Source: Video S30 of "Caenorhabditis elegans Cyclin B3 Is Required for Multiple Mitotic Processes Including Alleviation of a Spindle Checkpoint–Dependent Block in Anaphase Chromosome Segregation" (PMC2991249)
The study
The authors deplete CYB-3, a B-type cyclin (a partner of cyclin-dependent kinases), by feeding worms bacteria that make cyb-3 double-stranded RNA. They film the first embryonic divisions, and also test combinations with other genes, including dylt-1, which encodes a dynein light chain.

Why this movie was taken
It shows a weakened treatment, in which cyb-3 RNAi bacteria were diluted 20-fold with control bacteria. It serves as the comparison for embryos given the same dilution with dylt-1 RNAi. The one-cell embryo comes from a strain OD57 hermaphrodite: mCherry::histone H2B marks chromosomes (red) and GFP::alpha-tubulin marks microtubules (green). Single panel, both colours merged; spinning disk confocal, 1 µm Z-sections. The methods give one image every 30 s for live imaging; the file has 19 frames. No clock or scale bar is visible in the two frames checked.

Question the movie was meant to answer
With CYB-3 only partly depleted, how do the chromosomes and the spindle behave during the first mitosis, and on what timing?

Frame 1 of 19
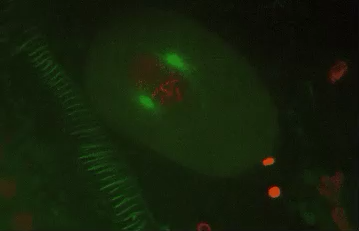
This is a *C. elegans* zygote, apparently still inside its mother, preparing to unite two parental genomes on its first mitotic spindle. Normally, dynein and microtubules bring the oocyte and sperm pronuclei together, and the joined pair then moves to the cell centre and rotates. After the nuclear envelopes open, spindle microtubules capture kinetochores along the holocentric chromosomes, align them and, once the spindle checkpoint is satisfied, pull the sisters apart. B-type cyclins activate CDK-1 to drive entry into mitosis, and their destruction allows exit. The 20-fold RNAi dilution should leave some CYB-3, so the movie tests how well that remnant supports alignment, segregation and their timing.

The zygote is in prophase, with its pronuclei already together. H2B marks two adjoining territories, and the one nearer the embryo centre holds distinct threads, so condensation is under way. Tubulin is concentrated at two separated centrosomes flanking the junction, with no spindle between them. The centrosome axis lies across the embryo, so rotation is incomplete. Because pronuclei usually meet posteriorly, the nearer end is probably posterior, making the more central pronucleus probably maternal. The compact H2B body at the opposite edge may be a polar body, which would fit. One frame cannot show whether this stage is delayed.

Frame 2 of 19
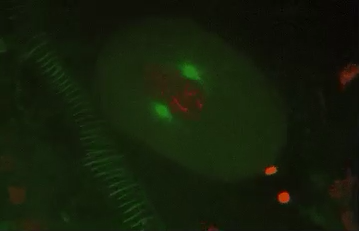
The zygote is still in prophase and is packing its chromosomes more tightly. In the more central pronucleus, the fine H2B-marked threads now appear as fewer, more distinct rods. Condensin probably drives this compaction, promoted by CDK-1, so enough cyclin-CDK activity seems present to carry condensation forward, whether from leftover CYB-3 or other B-type cyclins. Part of the difference could come from a slightly different focal plane. Chromosomes in the outer pronucleus are fainter and cannot be compared well.

The pronuclei are still separate, and tubulin has not entered the chromosome area, so the envelopes are probably still largely intact. The centrosomes keep their spacing and their transverse axis, so there is no visible rotation. Although the whole embryo shifted within the field, the pronuclei and centrosomes also seem to have moved slightly toward its centre. This would fit centration by dynein pulling on astral microtubules, but the step is small.

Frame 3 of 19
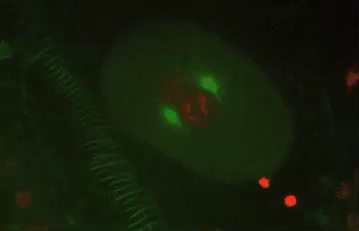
The zygote is still centring its pronuclei in prophase, without convincing rotation so far. Allowing for the embryo's own drift, the pronuclei and centrosomes moved together toward the embryo centre, roughly halving the remaining distance. This second step in the same direction strengthens the centration reading; dynein pulling on microtubules is the probable motor. One centrosome led, so their axis tilted by roughly 15° while their spacing hardly changed. The axis still lies mostly across the embryo. The polar-body candidate slid about 9° along the embryo edge in the same sense, so more than half of this tilt may be the embryo rolling rather than the centrosomes turning within it.

The central pronucleus still shows a few distinct, thick H2B-marked rods, probably in a different plane, so further condensation cannot be judged. Diffuse H2B stays within rounded pronuclei, and tubulin hugs their surface without visibly entering, so envelope breakdown has probably not begun. Partial CYB-3 loss has not stopped centration here.

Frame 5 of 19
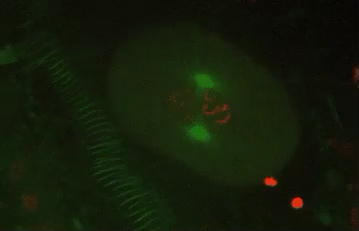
The zygote is rotating its centrosome pair and is probably now opening its nuclear envelopes, the step from prophase into prometaphase. The axis turned in two consecutive steps, about 45° in all. It turned back against the previous tilt, passed the transverse position and now lies about 60–65° from the embryo's long axis. The polar-body candidate slid by only a few degrees, so true rotation in this new sense looks likelier than rolling; the earlier opposite tilt was probably wobble or partial rolling. Dynein pulling on astral microtubules probably drives the turn. Meanwhile the centrosomes' midpoint has come close to the embryo centre.

Diffuse H2B still filled the more central pronucleus after the first step, then largely disappeared, leaving sharply outlined, bent chromosomes. In the same step tubulin rose inside both pronuclear territories from at or below its cytoplasmic level to slightly above it. Histone leaving while tubulin enters fits a newly permeable envelope better than a focal shift alone. Some haze persists around the fainter posterior chromosomes, so opening may be uneven. No organised spindle is visible and the parental chromosomes remain in separate groups. Enough CDK activity evidently remains to reach this stage; alignment is still untested.

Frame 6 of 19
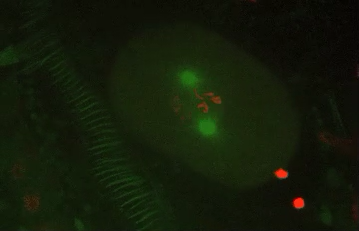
The zygote now looks to be in early prometaphase and is still turning its future spindle toward the long axis. The centrosome pair turned about another 25–30° at nearly constant spacing, leaving roughly 30° to go. Both parental chromosome groups swung in the same sense, so dynein is probably turning the complex as a unit. The polar-body candidate also slid along the embryo edge, by under 10°, so some rolling may contribute, but it cannot account for most of the turn.

A faint tubulin haze now fills the formerly darker space around the central pronucleus's chromosomes, strengthening the case that its envelope has become permeable. Those chromosomes are thicker, fewer in view and closer to the line between the centrosomes, suggesting further compaction or early capture, though a focal shift could contribute. The posterior chromosomes remain fainter and separate, with no metaphase plate or organised spindle fibres. Residual CYB-3 or other cyclins thus still permit rotation and probable mitotic entry; alignment remains unresolved.

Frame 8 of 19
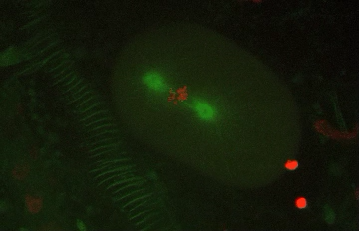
The zygote has brought both parental chromosome sets onto a shared, recognisable spindle and is in mid-to-late prometaphase. The maternal chromosomes first packed into a band between the centrosomes, with the presumed paternal ones trailing at its side; the sets now lie midway between the poles. Tubulin tapers from each aster toward them, suggesting kinetochore capture and two-sided pulling. Still, the chromosomes form a loose clump, with two partly distinct groups along the spindle, rather than a tight plate. Incompletely mixed parental sets seem likelier than early anaphase.

The spindle turned about 40° in two similar steps and is now within roughly 10° of the long axis; slight further sliding of the polar-body candidate explains little of this. Only in the second step did the poles separate, by about 15%, while the whole spindle shifted toward the presumed posterior. Stronger posterior cortical dynein pulling is a probable cause. Partial CYB-3 loss has not blocked spindle assembly or congression here; plate formation and anaphase timing remain open.

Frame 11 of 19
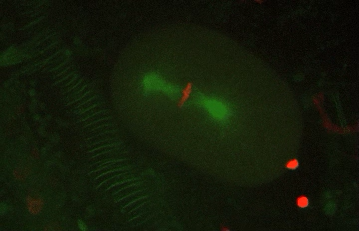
The zygote has completed congression and holds its chromosomes at a metaphase plate. First, the two partly distinct parental sets merged into one ragged band across the spindle, which supports the earlier reading of incompletely mixed sets rather than anaphase. The band then straightened and narrowed, staying midway between the poles. Balanced kinetochore pulling, probably helped by chromosome-directed pushing, would produce this alignment. The remaining cyclin B activity evidently supports it here.

The poles separated another 20% or so as the plate formed, then held their spacing, so the spindle reached a metaphase steady state. It shifted centrally and partly back, without sustained posterior movement. The presumed posterior aster now looks flatter, possibly from cortical pulling, though focus could contribute.

No sister separation is visible. At the stated frame rate, probable envelope opening was about 3 min ago. Normal embryos begin anaphase 110–190 s after complete envelope breakdown (PMC3411242), so sister separation is due about now; any checkpoint-dependent delay remains unresolved.

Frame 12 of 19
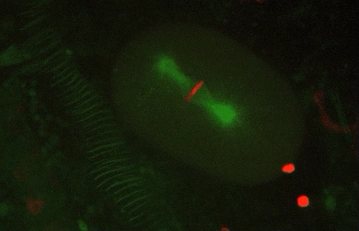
The zygote is still in metaphase, with its sister chromatids unseparated, but its spindle is being pulled on strongly. H2B marks one thinner, straighter plate midway between the poles, with no gap, so alignment has tightened further. Kinetochore pulling from both sides probably flattens it while cohesin still holds the sisters together.

The spindle turned about 15–20° and now lies almost parallel to the long axis. The presumed posterior pole swung roughly twice as far as the other, mostly sideways, while the polar-body candidate slid by only a few degrees, so rolling explains little. Uneven cortical dynein pulling is the likely cause, perhaps an early swing of the rocking usually most vigorous in anaphase; one swing cannot establish rocking. The poles also parted by a little under 10%, so my steady-state reading was premature, although reduced tilt out of the focal plane could add to this.

Probable envelope opening was now about 3.5 min ago, already beyond the 2.5–3 min at which sisters part in this study's untreated-control movie. The spindle spans over a third of the embryo's length, against about a quarter in that control's last metaphase image, so the poles are being stretched while the sisters stay joined.

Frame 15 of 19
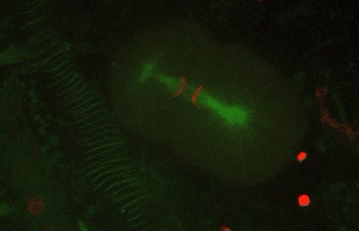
The zygote has entered anaphase: its sister chromatids have parted while cortical forces stretch and rock the spindle. The H2B plate first thickened, then split into two parallel bands, and their separation widened to nearly a fifth of the spindle length. No H2B bridge crosses the gap in this plane, so cohesin was probably cleaved after APC/C activation and most sisters disengaged cleanly.

The poles parted by about 30%, while the chromosomes came little or no closer to them. Spindle elongation (anaphase B) thus explains most of the separation, as is typical in this embryo. The presumed posterior pole swung sideways and back, which strengthens the rocking interpretation, and its aster flattened toward a bar, fitting strong posterior dynein pulling. A shallow dent beside the mid-spindle may be early furrowing.

Visible separation came about 4.5 min after probable envelope opening. In this study's untreated-control movie, judged by the same H2B loss and tubulin entry, it comes after 2.5–3 min, so this zygote is probably 1.5–2 min late. Reduced CYB-3 therefore still supports segregation, but apparently with a delay in metaphase; checkpoint involvement is untested here.

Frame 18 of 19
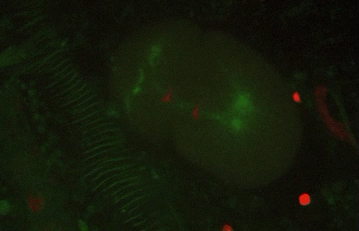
The zygote is leaving mitosis and starting to divide in two, in late anaphase or early telophase. The sister sets moved apart quickly and then slowed, nearly doubling their separation, with faint midzone tubulin between them. Clear notches on both sides deepened most in the last step, supporting my early-furrow reading. The furrow runs between the sets and leaves a smaller cell at the presumed posterior, which strengthens that polarity call.

The anterior aster resolved into two foci, while the posterior one stretched into a thin bar and then broke up. Known centrosome disassembly combines phosphatase action with cortical pulling on weakened material, and posterior centrosomes deform along the embryo's short axis (PMC5829501); the same process probably acts here. In the control movie the posterior aster spreads and breaks apart about 3 min after sisters part, but here within 2 min. Measured from envelope opening, the two are similar, so the centrosomes may have kept near-normal time while the sisters separated late.

Pole spacing grew by about 10%, and the sets are apart by only about a third of it. The control's sets also stay well short of their poles, so this is normal anaphase geometry for this embryo, not evidence of weak kinetochore pulling. H2B looks dimmer and smaller, but a focal shift could explain that, as the polar-body candidate slid substantially. Partial CYB-3 depletion thus permits separation and furrowing.

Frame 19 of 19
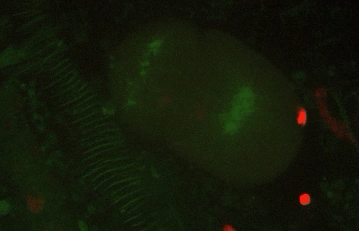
The dividing zygote is in telophase and taking its old spindle poles apart, but the movie ends before cytokinesis can be judged. The anterior tubulin mass has stretched from two foci into a broad bar across the embryo, its ends roughly half again as far apart, and the posterior one has broken into a string of patches. Cortical dynein is probably still pulling the daughter centrosomes and loosening centrosome material apart.

The sister sets are slightly farther apart but still short of the poles, and H2B has faded to faint smudges. Decondensation is due: in the control movie chromatin becomes rounder and dimmer about 2.5 min after sisters part, the interval reached here. But the embryo probably also rolled: the polar-body candidate slid and grew while nearby maternal tissue stayed sharp. That could add to the fading, hide midzone tubulin and make a furrow notch shallower, so neither normal nuclear reformation nor furrow regression can be inferred.

Partial CYB-3 depletion thus allowed alignment, separation and furrow onset, after an anaphase delay of probably 1.5–2 min. Complete segregation and abscission remain unshown.

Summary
The zygote joined two parental genomes on one spindle, separated the sister chromatids and began to cleave. Times assume one frame every 30 s. At 0 min the adjoining pronuclei were condensing beneath two centrosomes set across the embryo. Over about 2 min, dynein probably centred this complex; its axis first tilted slightly one way, perhaps with embryo roll, then turned steadily the other way. By 2 min diffuse H2B had largely left the central pronucleus and tubulin was entering, suggesting envelope opening. The spindle was nearly aligned with the long axis by 3.5 min, its parental sets still partly distinct. A single plate stood midway between the poles by 5 min and flattened by 5.5 min, implying balanced kinetochore pulling, while the poles were already being stretched. Sisters parted at about 6.5 min and lay in two parallel bands at 7 min, as cortical forces elongated and rocked the spindle. By 8.5 min a furrow was cutting off a smaller, presumed posterior cell. At 9 min both asters were spreading and breaking up. Enough cyclin-CDK activity evidently remained for each step, although depletion was not measured here.

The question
With CYB-3 partly depleted, the chromosomes condensed (frames 1–5), joined a bipolar spindle (frame 8), formed a tight plate (frames 11–12) and separated without a visible bridge (frames 14–15), before furrowing (frame 18). Separation appeared about 4.5 min after probable envelope opening. In the study's control movie, whose clock confirms 30 s frames and which can be scored by the same H2B loss and tubulin entry, it takes 2.5–3 min; published normal embryos average 132 s from complete breakdown (PMC3411242). Sisters therefore probably parted 1.5–2 min late, mostly after the chromosomes had aligned. In the undiluted cyb-3 RNAi movie a single plate persists for at least 9 min after opening, so the dilution greatly weakens the block. The dilute cyb-3 + dylt-1 movie, if also taken at 30 s, separates after 2.5–3 min, as the control does. These are single embryos, and none tests the checkpoint. Complete segregation and abscission remain unshown, because H2B faded by frame 19.

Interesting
1. Centrosomes may have run ahead of the chromosomes. Before sisters parted, the spindle already spanned over a third of the embryo, against about a quarter in the control's last metaphase image. The posterior aster then broke up within 2 min of separation, against about 3 min in the control, yet about 6.5 min after opening in both. A selective delay of sister separation, with a centrosome cycle on near-normal time, would explain this. Confidence is moderate. Film a centrosome-scaffold marker with H2B in graded depletions, with and without the checkpoint.

2. The spindle turned late. Its axis was still 60–65° off at probable envelope opening (frame 5) and nearly aligned by frame 8. The control also finished turning after opening, but was only about 25–35° off then. Reduced CYB-3 might weaken dynein-driven rotation, or this may be variation between embryos. The turn is well supported, its cause is not. Compare rotation with envelope opening in many controls and graded depletions, using a nuclear-envelope marker.

3. Two features look normal rather than defective. The parental sets stayed partly distinct until frame 8, but separate groups also persist briefly after opening in the control. The sister sets ended apart by only about a third of pole spacing, close to the control's 37–40%, as expected where spindle elongation does most of the work. Confidence is moderate, since late focus was poor. Track poles and kinetochores in 3D.

